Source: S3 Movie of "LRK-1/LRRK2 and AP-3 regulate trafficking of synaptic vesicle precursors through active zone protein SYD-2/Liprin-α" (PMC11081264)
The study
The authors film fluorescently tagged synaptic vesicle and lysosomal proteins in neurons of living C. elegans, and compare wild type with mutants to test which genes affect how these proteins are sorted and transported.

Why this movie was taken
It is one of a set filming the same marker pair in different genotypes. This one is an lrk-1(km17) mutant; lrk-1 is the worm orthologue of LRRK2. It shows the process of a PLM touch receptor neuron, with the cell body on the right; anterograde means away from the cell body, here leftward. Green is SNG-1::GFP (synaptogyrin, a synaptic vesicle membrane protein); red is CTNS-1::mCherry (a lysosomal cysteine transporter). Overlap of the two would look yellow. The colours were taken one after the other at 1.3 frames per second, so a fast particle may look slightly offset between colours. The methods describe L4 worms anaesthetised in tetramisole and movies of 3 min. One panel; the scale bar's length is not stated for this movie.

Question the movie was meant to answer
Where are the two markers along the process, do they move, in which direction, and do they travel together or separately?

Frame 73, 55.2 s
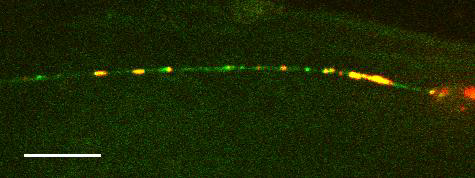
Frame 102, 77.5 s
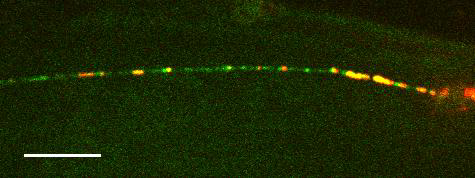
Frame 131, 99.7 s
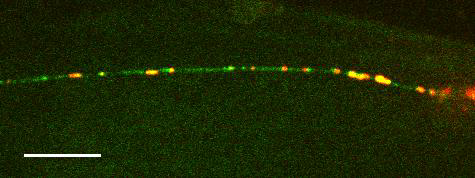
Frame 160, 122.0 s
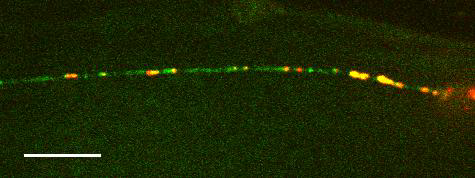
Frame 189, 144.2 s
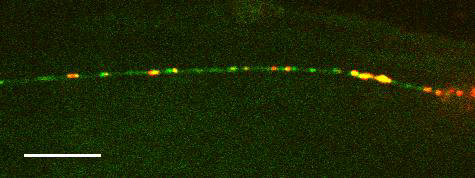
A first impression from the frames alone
When a mixed carrier splits, the part weighted to CTNS-1 leaves and the part weighted to SNG-1 stays, whichever way the mobile part goes. Seen: at 43.0-45.3 s a CTNS-1-weighted part runs retrograde and an SNG-1-weighted punctum stays. At about 59 s a distal CTNS-1-weighted part steps anterograde and the SNG-1-weighted part stays, still distinct at 178 s. By 119.7 s a CTNS-1-weighted part again runs retrograde and leaves an SNG-1-weighted punctum. The bias persists at rest, so sequential imaging cannot explain it. Inference: the CTNS-1-rich membrane may hold the active motors, or the SNG-1-rich membrane may be tethered, so mobility and sorting could be linked inside the axon without LRK-1. Exceptions are the small SNG-1-weighted puncta that move at 72 s and near 150 s, and the SNG-1-rich carrier that leaves at about 12 s. The sample is small.

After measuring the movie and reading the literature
Red carriers leave parked green spots behind
What looked like mixed carriers splitting three times is, in two of the three events, a lysosome-marker carrier leaving one synaptic-vesicle spot that was already parked there; the third event remains open.

Whether spot and carrier were ever one membrane cannot be tested in this movie. What can be tested counts against the three-split reading.

In 3 of 3 named events the part that stays is greener (SNG-1) than the carrier was or than the part that leaves: for example 0.34-0.36 against 0.61-0.66 green fraction at the distal site. The bias lasts at rest and survives axon-background subtraction. As a rule for this movie it is weaker: of 7 scorable departures, 4 have a redder mobile part, 2 leave whole and 1 is slightly greener.

Two of the three events occur at one green spot near x 330. It is visible before the carrier sits on it and after the last carrier leaves: fixed-window green is 2517-3895 in frames 1-27 and 3262-3550 in frames 160-230, and higher in between while carriers are on or near it. Between the events a mixed carrier runs into it and later a carrier leaves. This is parking and departure.

The distal event is less clear. The carrier is already there at frame 1. A hidden green spot fits 10 of 10 windows, from 55 s before separation to 20 s after, but the same model gave one spurious spot in four control windows. Against plain parking, the spot moves 3-4 px towards the cell body around separation while a neighbour moves about 1 px, some red stays with it, and the carrier's fitted green share falls, though clipping may contribute. I give parking 55-60% here; fission or release of tethered organelles is open.

Crossing alone can give this look. At the green spot near x 308, 4 of 4 scored crossings leave green within 20% while its colour turns mixed and back. Elsewhere green is within 20% after 56 of 90 crossings in WT, 6 of 11 in apb-3 and 5 of 6 in unc-104; in WT that equals the no-crossing scatter, so no effect is detected but the measure is noisy. syd-2 had no crossings.

The proposed motors-on-CTNS-1 or tether-on-SNG-1 mechanism is untested. The paper's S3C shows about half of moving lrk-1 vesicles carrying SNG-1 alone, so SNG-1 membrane is not generally immobile. The paper shows stationary tracks (S3A) and draws sorting before the axon (Fig 7A), and in what I read does not score axonal separations. The nearest opened paper, PMC7873188, already warns of pauses at stalled vesicles; what is left is a two-colour example of that ambiguity, plus one unresolved event.

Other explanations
1. True fission, CTNS-1-rich part mobile (first reader). For: 4 of 7 scorable departures redder; at the distal site a shift at separation, a red remnant and a fall in the carrier's G/R. Against: 2 of 3 named events use one pre-existing spot; 2 departures left whole and 1 was slightly greener; SNG-1-only particles move (faint green tracks; about 52% of moving vesicles in lrk-1, S3C). About 15% overall, about 35-40% for the distal event.
2. Two docked organelles, briefly tethered, then released. Fits the distal shift; not distinguishable here from fission or from plain parking. It is a variant of the best explanation.
3. Sequential-colour lag. Against: bias persists through tens of frames at rest. Under 3%.
4. Fixed chromatic shift. Against: carriers near x 137, 155 and 320 have R and G edges within about 1 px with no common direction. For: two other objects (near x 283 and 337) also show green extending further left, which neighbouring green spots explain but do not prove. Under 5%.
5. Clipping or scaling. It distorts the bright carriers, so the pre-split ratios and the fall in G/R at the distal site may be partly artefact; it cannot make separate unclipped spots of different colour.

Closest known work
Nearest opened: PMC7873188. Reports SV precursors stalled from before imaging to its end and says resolution cannot tell a pause at a microtubule end from one at a stalled vesicle, so excludes such sites. Same: motile cargo pausing at an already stalled vesicle. Differs: no lysosomal marker, no colour separation. Left as new: only that in two colours this encounter can imitate a composition-biased split.
PMC11081264 (opened): same neuron, markers and allele; SV-lysosomes and stationary tracks; separations not analysed in what was read.
PMC5716593 (opened): lrk-1 and unc-16 alter SV carrier composition and size in PLM; lengths measured away from stationary particles; no splitting in the passages returned.
PMC7478246 (opened): in mammalian axons SV precursors and lysosomes move mostly separately; not lrk-1, no splitting.
Abstract only: PMC6823667 (stalled organelles and crowding); PMC5412567 (endosomal tubule fission, precedent for rival 1).

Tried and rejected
First crops missed the axon, redone in 6-8. R and G budgets are roughly conserved at the distal site but fit both fission and detachment. Hidden-spot integrals alone were dropped as proof (spurious fit in 1 of 4 control windows). The earlier use of median crossing ratios alone hid scatter; replaced by counts against a no-crossing background. In apb-3 that background is worse than the crossings (17/34 v 6/11 within 20%), so apb-3 gives little support. The apb-3 path followed the scale bar on the left, so only x above 180 was used. Departure at frame 107 rejected because its window includes a resident green spot. A possible WT split with a green mobile part (near x 333, frames 65-75) was seen by eye only and is not claimed. Searches (24-27, 36-38) found no report of composition-biased splitting, in the open subset only.

